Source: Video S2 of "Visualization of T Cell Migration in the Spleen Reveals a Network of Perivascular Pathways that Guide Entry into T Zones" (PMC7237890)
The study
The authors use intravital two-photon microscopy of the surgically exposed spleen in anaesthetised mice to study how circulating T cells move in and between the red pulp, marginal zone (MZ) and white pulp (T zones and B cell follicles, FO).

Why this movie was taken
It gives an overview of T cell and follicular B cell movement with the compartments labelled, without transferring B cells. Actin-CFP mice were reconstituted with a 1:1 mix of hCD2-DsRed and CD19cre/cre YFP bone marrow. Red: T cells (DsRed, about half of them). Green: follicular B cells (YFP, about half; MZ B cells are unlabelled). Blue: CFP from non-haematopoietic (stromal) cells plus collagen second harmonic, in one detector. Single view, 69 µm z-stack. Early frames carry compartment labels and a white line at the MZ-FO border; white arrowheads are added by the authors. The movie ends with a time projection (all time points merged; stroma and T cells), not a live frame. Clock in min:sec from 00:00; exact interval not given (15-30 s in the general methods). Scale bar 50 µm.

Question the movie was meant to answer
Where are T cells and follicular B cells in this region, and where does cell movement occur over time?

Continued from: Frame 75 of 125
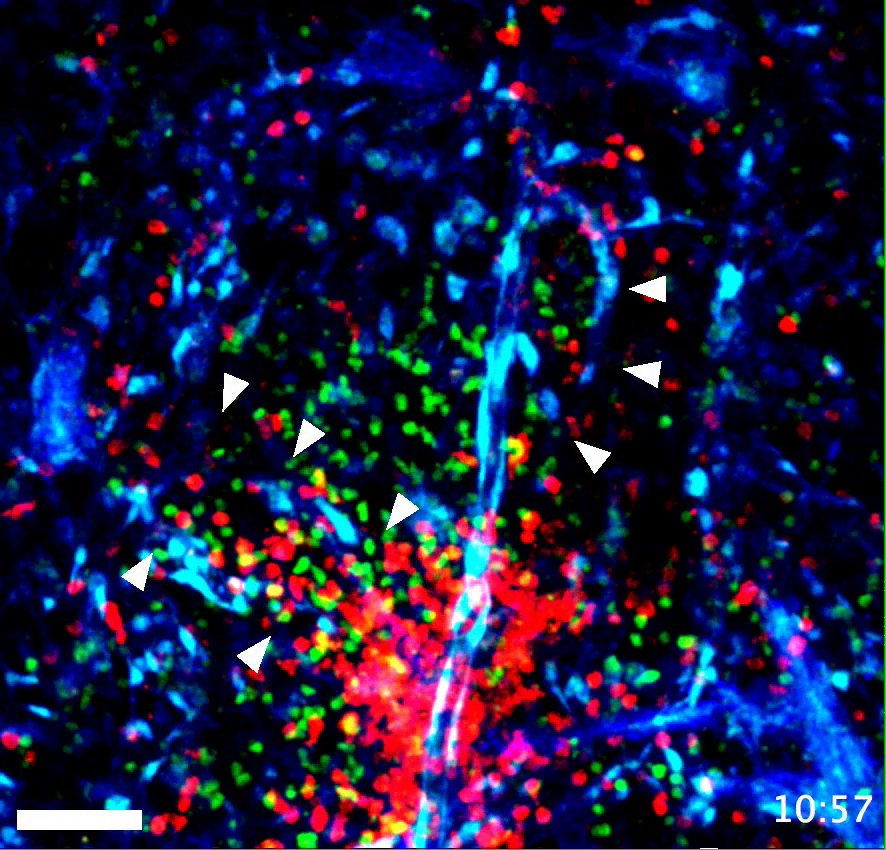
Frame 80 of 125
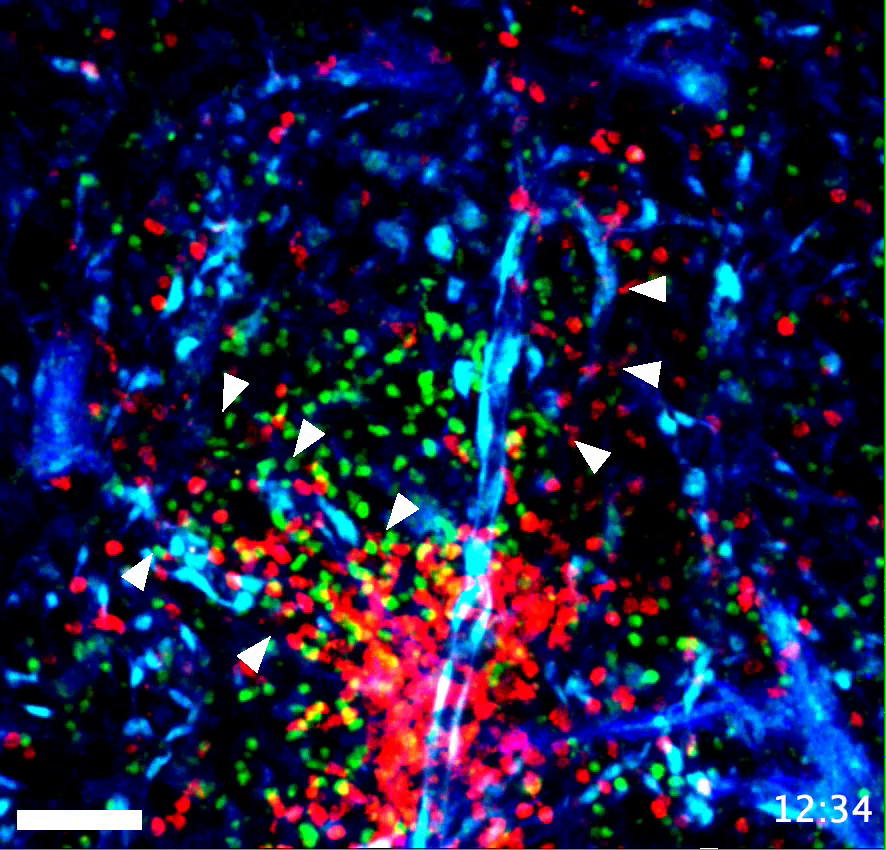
T cells and follicular B cells keep probing their surroundings without leaving their compartments in bulk. The DsRed-YFP overlap beside the arteriole persists for another 97 seconds. Meanwhile a separate T cell climbs about 12 µm along the vessel from the T zone tip, touches the overlapped group near 11:55 and has drawn apart again by 12:34. Visits like this suggest that T cells repeatedly sample this spot; stacking or a changed partner remains possible, and none of it indicates antigen recognition.

A YFP B cell between the arteriole and the lower strand draws out into a thin shape, as expected of a motile cell squeezing between neighbours. Near the broader tract, a rod-shaped T cell swings crosswise almost in place, so even an elongated outer cell need not be travelling; a round T cell beyond the strand stays parked.

The CFP-positive body beside the arteriole returns, vanishes and returns again, which supports small depth fluctuations. At the hook, the third T cell travels about 12 µm further and becomes a compact body on the arteriole, while the bend stays bright. One T cell has therefore probably crossed from the outer side of the hook onto the arteriole, though it has not been seen to reach the T zone.

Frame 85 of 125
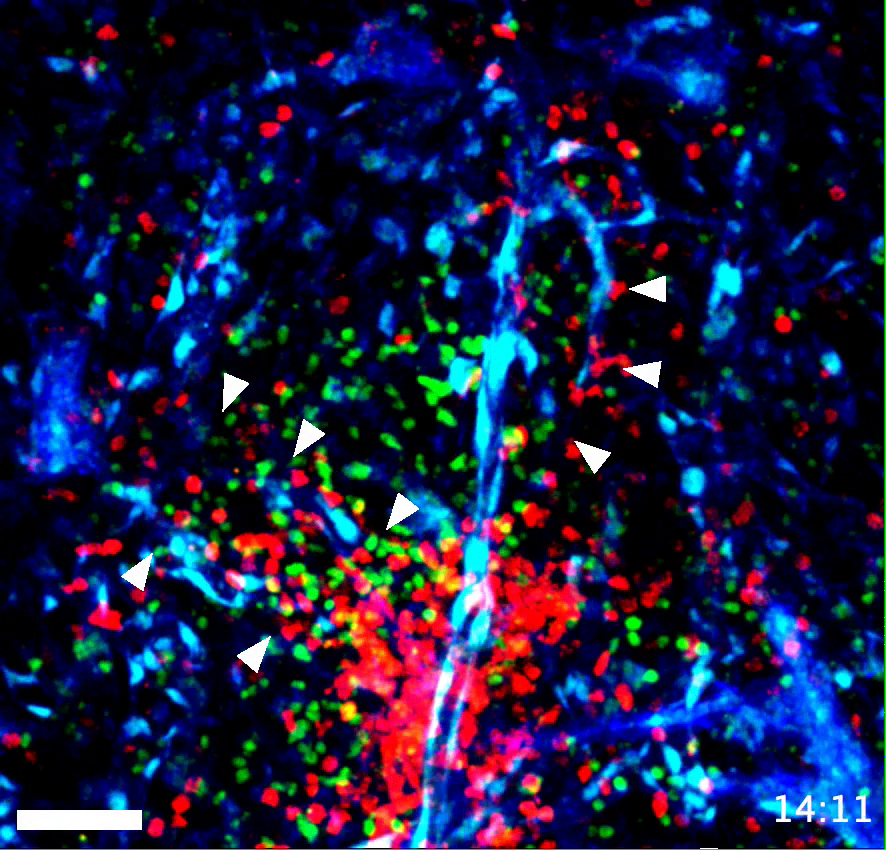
T cells now crawl and change shape at the lower end of the strand, more evidence that its surface is a working substrate. The strand's end is already visible at 13:13. DsRed cells by the middle arrowhead then merge into a bright crosswise form by 13:32, which by 14:11 spreads into a branched group reaching below that end, toward the follicle side. Several cells probably contribute. Around the hook's top, a T cell arc breaks into separate cells, but their identities are lost as they regroup, so I cannot follow any of them from one end to the other.

Beside the arteriole on its follicle side, a T cell moves about 13 µm away from the T zone from 13:13, stretching along the CFP-positive body and overlapping it and a YFP B cell by 14:11, consistent with squeezing along stroma. Across the vessel, the DsRed-YFP overlap persists, now for almost four minutes since 10:19. This makes a chance crossing less likely, though a partner swap or stacking remains possible.

A round T cell beyond the strand stays parked, and the T zone and follicle stay distinct.

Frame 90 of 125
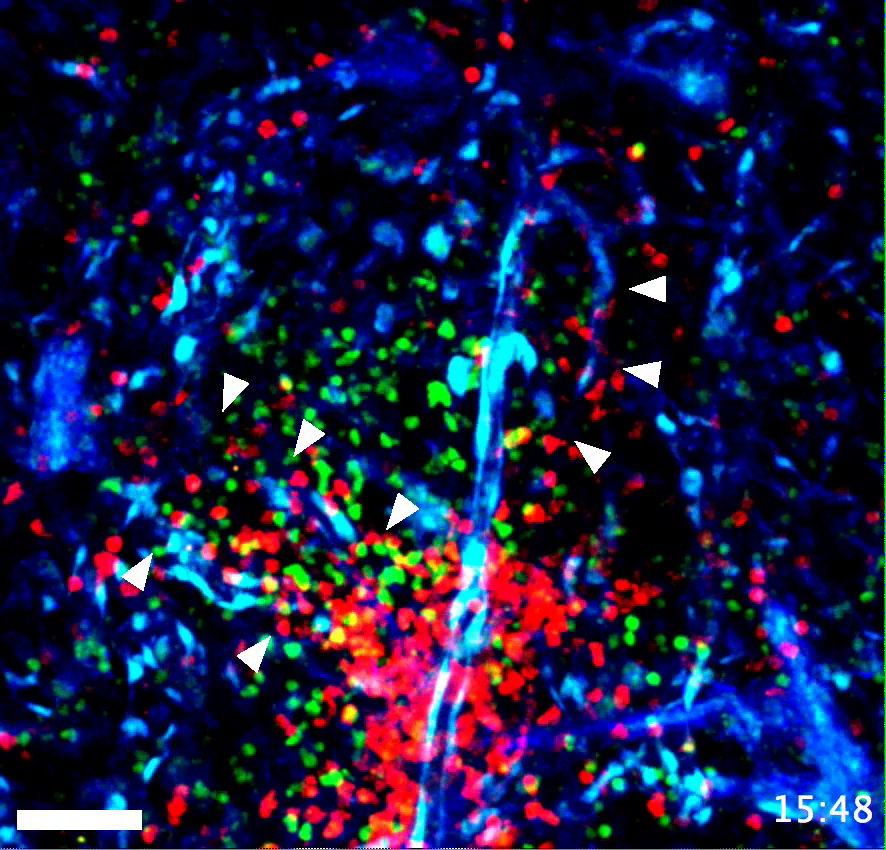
T cells at the strand's lower end disperse instead of filing along it, so this surface seems to be a place of local crawling and turnover. The branched DsRed group dims by 14:50 and then resolves into separate cells on both sides of the strand's end, confirming that several cells formed it. The T cell by the upper arrowhead fades while others appear on the arteriole side, but I cannot tell whether any crossed.

The clearest movement is at the lowest arrowhead, where a T cell lengthens and shifts about 6–8 µm toward the arteriole, mostly by 15:09, then slows. This is a short step between strand and vessel. Beside the CFP-positive body, the squeezed T cell signal moves roughly 10 µm along the arteriole, away from the T zone, then stops. Their different headings favour start-and-stop searching over a shared stream.

The DsRed-YFP overlap has lasted about five and a half minutes, making a longer contact more plausible, though not proof of antigen recognition. The compartments remain distinct.

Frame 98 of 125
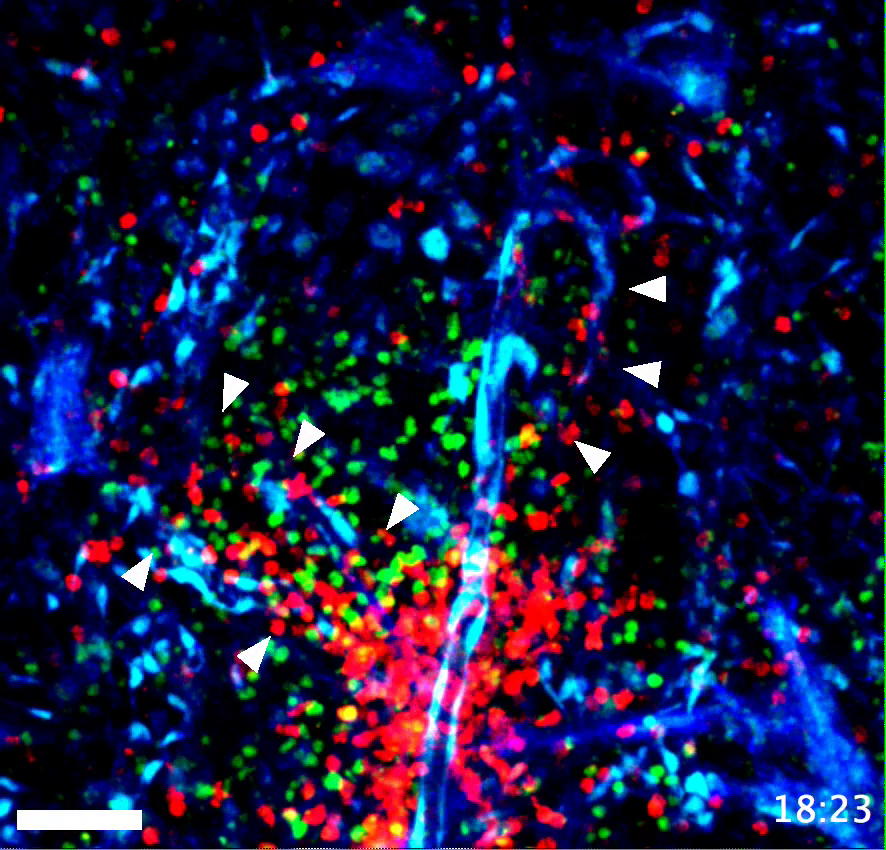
T cells in the broader tract are working along a stromal surface, again changing shape more than they advance. Beside the rod-like CFP-positive stroma, a DsRed column narrows and bends by 17:05, then spreads into a branched form by 18:03, while a neighbouring T cell signal overlaps the rod. This is consistent with adhesion and probing, though more than one cell may contribute.

On the arteriole's follicle side, the T cell that had paused by the CFP-positive body sets off again and moves about 11 µm further from the T zone before it fades near 17:50. Since 13:13 it has covered about 35 µm along the vessel, so a T cell can travel past the follicle by following the arteriole.

Across the arteriole, a DsRed-YFP overlap has been present for about eight minutes, but from 16:46 a second T cell stretches up to it, and the overlap ends about 5 µm farther from the vessel. This weakens my case for one long contact; a changing partner now seems equally plausible.

The T cell group at the strand's lower end is sparser, with a short chain higher up, but stromal processes beyond the strand reappear, so depth change prevents me from calling it ascent. The T zone and follicle persist, and several outer T cells remain parked.

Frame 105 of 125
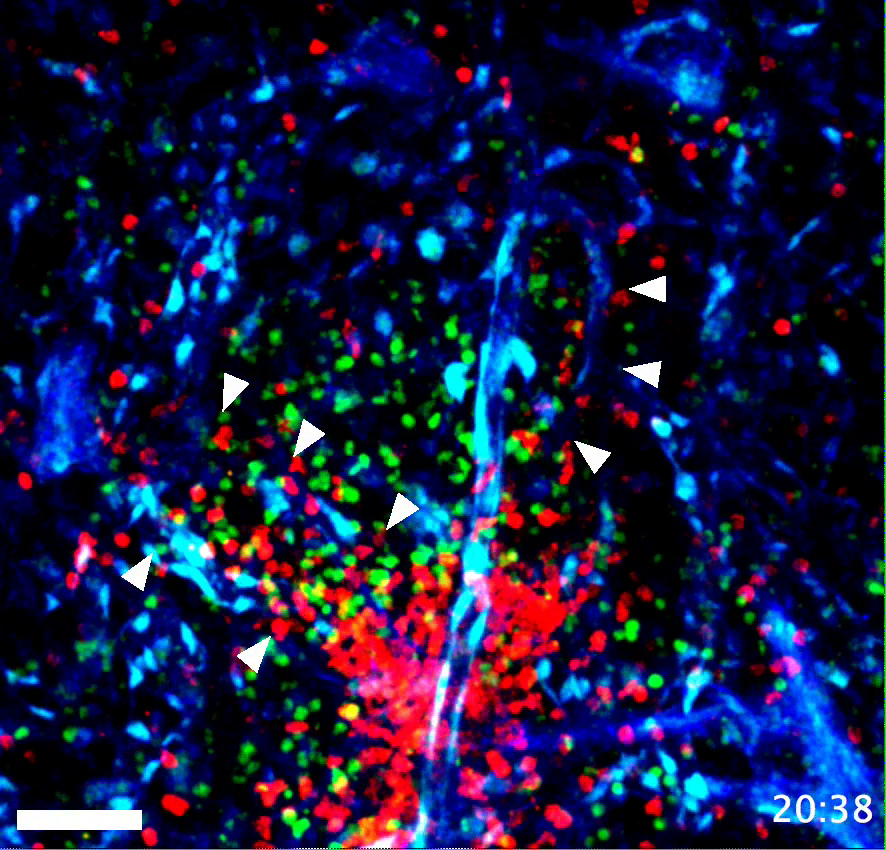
T cells beside the rod-like stroma in the broader tract now appear to turn probing into steps. The branched DsRed signal shrinks by 19:21, one part stretches from the rod toward the follicle by 19:59, and it ends as a compact body about 9 µm farther from the T zone, while two other T cell bodies stay spaced along the rod. One cell could have advanced, or a clump of three could have come apart.

By the lowest arrowhead of the curved strand, T cell signal shifts the other way, about 10 µm toward the T zone, and lengthens, though identity there is uncertain. At the T zone tip, a T cell crosses the arteriole and then climbs it, ending about 10 µm farther from the T zone. Opposed headings again fit two-way routes. The T cells higher up form a chain on the strand's arteriole side, without clear progress.

Across the arteriole, the long DsRed-YFP overlap largely resolves into adjacent T and B cells, favouring changing neighbours over one stable pair. A B cell chain at the T zone edge also separates into individual cells. Several outer T cells remain parked, and the compartments hold.

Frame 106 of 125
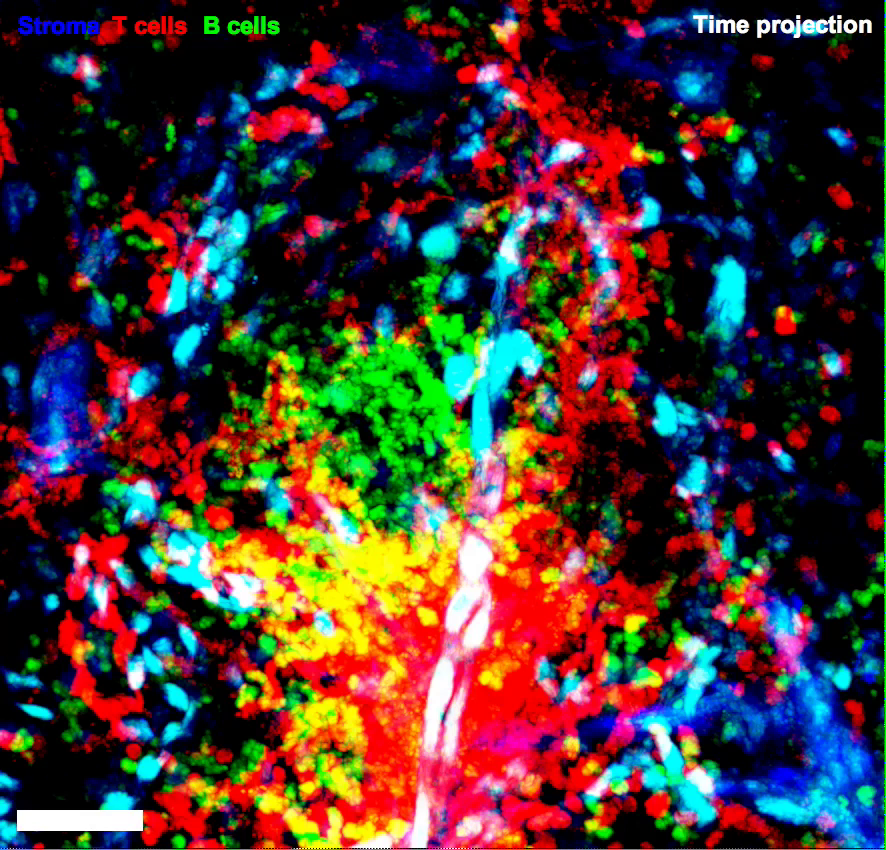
Over the whole recording, T cells repeatedly occupy particular corridors rather than spreading evenly between compartments. This is a projection of all time points, so the sudden DsRed expansion is accumulated occupancy, not influx. The T cell trace runs nearly continuously from the outer tissue above the hook, around its bend and down beside the strand toward the T zone, strengthening the case for a perivascular route. It cannot show direction or that any one cell made the full trip, and shifting depth may widen it.

The follicle core stays almost purely YFP, so B cells hold it while T cells pass mainly around it, probably reflecting chemokine and stromal differences. In the broader tract and along the T zone edge, DsRed and YFP overlap extensively: both cell types use this space, at different times or depths. Several outer T cells remain compact spots, as expected if parked. Between arteriole and strand, T cells are more prominent than my two-sided follicle reading implied.

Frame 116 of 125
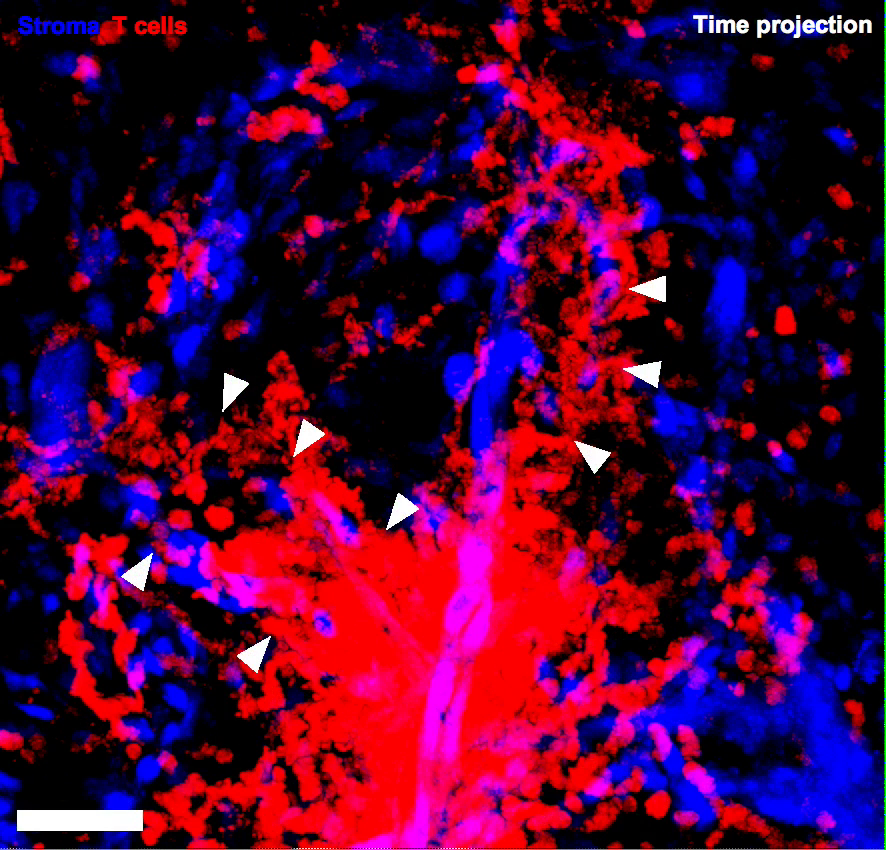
T cells use two corridors that join the T zone and flank the follicle. No time passes here: the YFP channel is simply removed from the projection, leaving the T cell footprint. The follicle core is almost free of DsRed, with about a tenth of its area covered against about 70% or more of either corridor, so T cells largely avoided it, probably for lack of chemokine cues or adhesive stroma suited to them.

In the broader tract, DsRed is continuous with the T zone and thins outward, reaching scattered T cells in the probable marginal zone. A thin line in the stroma-collagen channel runs from beside the rod-like stroma to the arteriole. Unlike the rod, it lacks the spill-over that bright CFP cells show in the YFP detector, so it is probably mostly collagen. It may be the sheath of a small vessel branch, which would make both corridors perivascular; other work links directed T cell migration in the splenic T zone to aligned collagen (PMC13721799).

T cells occupy the hook and its inner side, then bend toward the T zone, but are sparse along the arteriole segment facing the follicle. At least one T cell crawled along that segment earlier, so it is passable but little used, and local stroma may matter as well as vessel contact. Accumulated occupancy still cannot give direction or prove full passage.

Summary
Splenic white pulp keeps lymphocytes sorted while the cells themselves move. At 00:00, DsRed T cells packed around the arteriole and YFP B cells filled the follicle at the T zone tip, an arrangement that held for about 20 minutes. In other work, CCL19/CCL21 and CXCL13 maintain this sorting. T cells regrouped continually in two tracts flanking the follicle: a curved, probably perivascular strand, joined to the arteriole as a hook from the start, and a broader T and B cell tract. Many steps were short, with pauses, but some T cells travelled farther. Two crossed the hook's bend toward the arteriole and left into the outer tissue (to about 05:10 and 09:00), a third probably crossed onto the arteriole (09:21–12:34), and one followed the arteriole past the follicle for about 35 µm (13:13–17:45). Others moved 10–14 µm toward the T zone (around 04:30 and 09:00). B cells shifted locally but stayed mainly in the follicle. Most outer T cells were parked, although one large cell crawled nearly 40 µm in the first five minutes. The final projection showed T cell traces continuous with the T zone along both tracts and sparse in the follicle core.

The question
The movie answers this well for location and partly for movement. T cells concentrate around the arteriole, B cells in the follicle, and both mix at the T zone-follicle edge and in the broader tract (frames 11 and 42). T cells move most along the curved strand and within the T zone: over about three minutes the typical tracked T cell shifted about 4 µm there, against 2 µm in the outer tissue. B cells move within the follicle and the shared space. Frames 106 and 116 show the two tracts as preferred T cell corridors, probably perivascular, reaching from the T zone toward the marginal zone and outer tissue. Individual cells went both ways, so neither net direction nor entry versus exit is shown, and no cell was followed from outer tissue into the T zone. Half-labelling, crowding and overlap in depth limit the detail.

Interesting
1. T cell occupancy is sparse along the arteriole segment facing the follicle, though dense around the T zone segment and the hook (frame 116); yet one T cell crawled along it for about four and a half minutes. Perivascular stroma may differ locally. I am confident of the pattern but unsure of the cause. Testing: stain stroma for CCL21, CXCL13 and adhesion molecules, and image T cells after CCR7 blockade.

2. A thin line links the broader tract's rod-like stroma to the arteriole (frame 116), and is probably mostly collagen, because it lacks the spill-over of bright CFP cells. It may sheathe a small vessel branch guiding T cells; confidence is low to moderate. Testing: label blood and endothelium, separate collagen signal from CFP, then reconstruct the volume.

3. A round T cell beyond the strand stays within about 6 µm from 00:00 to 20:38, as do several other outer T cells within about 8 µm, while others leave winding traces. They could be retained, resident or dying. I am confident they are nearly immobile but not why. Testing: track them with a viability dye and markers of residency and macrophages, and test integrin blockade.

